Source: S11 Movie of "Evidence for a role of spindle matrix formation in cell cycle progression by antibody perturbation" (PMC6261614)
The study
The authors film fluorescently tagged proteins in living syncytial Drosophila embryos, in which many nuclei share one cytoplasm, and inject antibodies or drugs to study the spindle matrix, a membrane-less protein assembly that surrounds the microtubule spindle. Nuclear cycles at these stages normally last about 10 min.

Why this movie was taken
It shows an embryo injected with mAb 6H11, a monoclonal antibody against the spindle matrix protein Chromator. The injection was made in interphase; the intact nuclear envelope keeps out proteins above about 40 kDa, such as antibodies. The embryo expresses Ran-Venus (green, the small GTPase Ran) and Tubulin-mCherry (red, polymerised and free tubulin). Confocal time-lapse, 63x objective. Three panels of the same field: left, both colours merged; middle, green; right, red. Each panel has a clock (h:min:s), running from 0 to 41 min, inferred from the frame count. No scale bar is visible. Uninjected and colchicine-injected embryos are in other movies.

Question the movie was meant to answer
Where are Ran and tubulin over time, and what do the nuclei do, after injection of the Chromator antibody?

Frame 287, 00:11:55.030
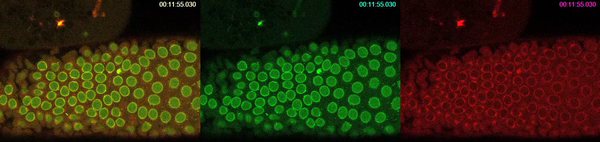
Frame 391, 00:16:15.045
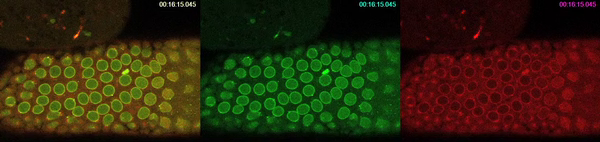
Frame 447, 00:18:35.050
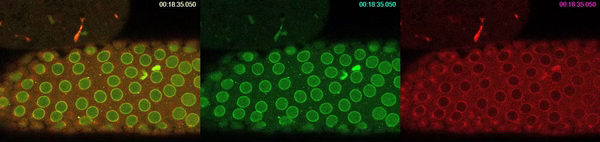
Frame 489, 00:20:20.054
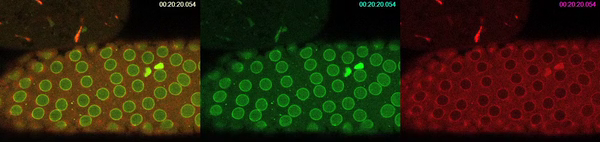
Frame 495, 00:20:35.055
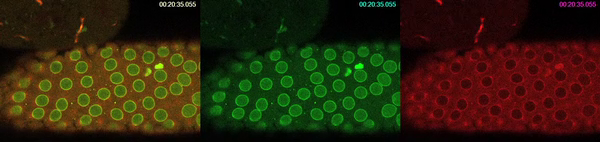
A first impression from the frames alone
Nuclei on the wave front partly open, take in tubulin and then close again without dividing. Between about 14 and 18:35, boundary nuclei gain modest tubulin, then regain sharp Ran-rich rims and lose tubulin without splitting. Mitotic entry is usually treated as switch-like, so apparent reversal after the barrier begins to fail is unusual. It suggests that Cdk1 activity peaked below the commitment level, or fell too early, at the edge of the wave. Tilt or focus could mimic rim loss, but the gain and later loss of tubulin in followed nuclei is harder to explain that way.

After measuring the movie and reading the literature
Boundary nuclei start mitosis, then stay undivided
In fly embryos injected with a division-blocking antibody, nuclei at the edge of the blocked zone let tubulin in when a division wave arrives, then stay whole and swell, so that the tubulin becomes diluted rather than being seen to leave.

Two tests go against the finding as worded. Multiplying each border nucleus's excess tubulin by its volume shows no clear net loss in 0 of 4 (P1 122 to 113, P2 98 to 98, P5 and P6 rising), so in this movie the decline can be dilution in swelling nuclei. And the Ran rims, which weakened but never vanished, did not measurably sharpen again in P1 or P2.

What remains is clear. The antibody 6H11 is reported to stop the second division before the nuclear envelope opens. From about 12:30 a mitotic wave enters from the right, where nuclei fill with tubulin and become spindle-like, and dies out across the field. Of 7 tracked border nuclei, 4 took in tubulin strongly and then declined (P1 0.87, 1.41, 1.18; P2 0.87, 1.17, 0.95; P5 0.94, 1.39, 1.22; P6 0.97, 1.72, 1.50) and 3 weakly; 3 of 3 usable interior controls did not rise. None of the 4 split while in view. Uptake was graded by position. The most opened nuclei (S1-S4) left view with their outcome unseen.

S2, a second embryo with a smaller dose, repeats the uptake in 7 of 7 tracked border nuclei, at both borders. There, 4 of 5 usable to the end fall to the level of deep controls (0.52-0.59), which dilution alone would not readily give; R4 lags and reaches 0.74. One of 5 control tracks, cL2, rises transiently, by drift or real response. Border nuclei are later among the largest in the field, while nuclei further out divide or fragment. Uninjected S9 lacks the behaviour; S4 gives only a hint; S8 and S14 cannot test it.

The best explanation is incomplete mitotic entry near the edge of the blocked zone, followed by closure and swelling. Border peaks overlap the neighbours' exit, which fits an early end to mitosis in the shared cytoplasm, but no Cdk1, dextran, histone or depth data exist for these nuclei, so cause and mechanism are untested.

The paper says there is no envelope breakdown and draws a single arrest state. Fig 1C shows the border nuclei without comment; Fig 6D appears to skip the wave. Nearest work outside it is partial mitotic entry in human cells (PMC7265243). Seven searches found no account of this at a wave border in a syncytium. The result qualifies 'no NEB' for border nuclei only.

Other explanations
1. Dilution by swelling instead of tubulin leaving: about 65% as the main cause of the decline in this movie (4 of 4 compatible). It does not explain the uptake, and does not readily explain the complete loss in S2.
2. Slow, ordinary nuclear export or exclusion after mitosis, with no early Cdk1 fall: about 40%, not separable here.
3. Focus, tilt or flow swapping nuclei: about 7%. One plane only. Against: rise precedes flow, neighbour order is kept, interior controls do not rise, S2 repeats it.
4. Field-wide change in cytoplasmic tubulin: real, part of each fall (controls 0.76 to 0.67), not all.
5. Tubulin gathered by import or by Chromator, which binds free tubulin (PMC4114980, abstract), without opening: about 10%. The uptake is continuous in space with nuclei that form spindles.
6. Division after leaving view: about 10% for P nuclei; open for S and F nuclei.

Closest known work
PMC6261614 (source, opened) is nearest: same local block, same swollen nuclei, border nuclei visible in Fig 1C. Left as new: the measured, graded tubulin uptake in border nuclei and their staying undivided while watched.
PMC7265243 (opened, passages): human cells lacking cyclin B plus Greatwall or ENSA/ARPP19 reach prophase but over 90% fail NEBD; tubulin influx marks NEBD. Same: partial entry. Differs: separate cells, no resealing in the passages read.
PMC7608951 (opened, passages): fly embryos arrested by cyclin RNAi and Cdk1 inhibition; no border nuclei in the passages returned.
Abstract only: PMC8823707 (barrier lost early in prophase), PMC5196020 (switch-like, irreversible entry), PMC4331435 (Cyclin A and ER in fly embryos), PMC4114980 (Chromator binds tubulin).
From memory, not tested: prophase reversal (antephase) and reversal under Cdk1 inhibition.

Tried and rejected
Nearest-neighbour tracks fragmented; replaced by seeded patch correlation. Main controls C1, C3, C4, C7 dropped (jump to other objects); P3/P4/P7 after frame 501 drift. Un-subtracted ratios made the loss look almost wholly shared with controls. Backward tracks from frame 741 merged B2 with B3, so giant nuclei are not identified with P nuclei. S2 backward tracks in a check broke at two 13 px jumps (frames 325, 331); redone with a shift-aware tracker (correlation at least 0.97, though the patch includes neighbours). In that rerun control cL2 rises to 0.98 at frame 312 and falls to 0.63, through drift or a weak real response: this counts against a clean control set; the other 4 controls (cL1, cL3, cR1, cR2) stay at 0.45-0.59. My first report treated the decline as real loss of tubulin; the dilution test did not support that and the claim is withdrawn for this movie.

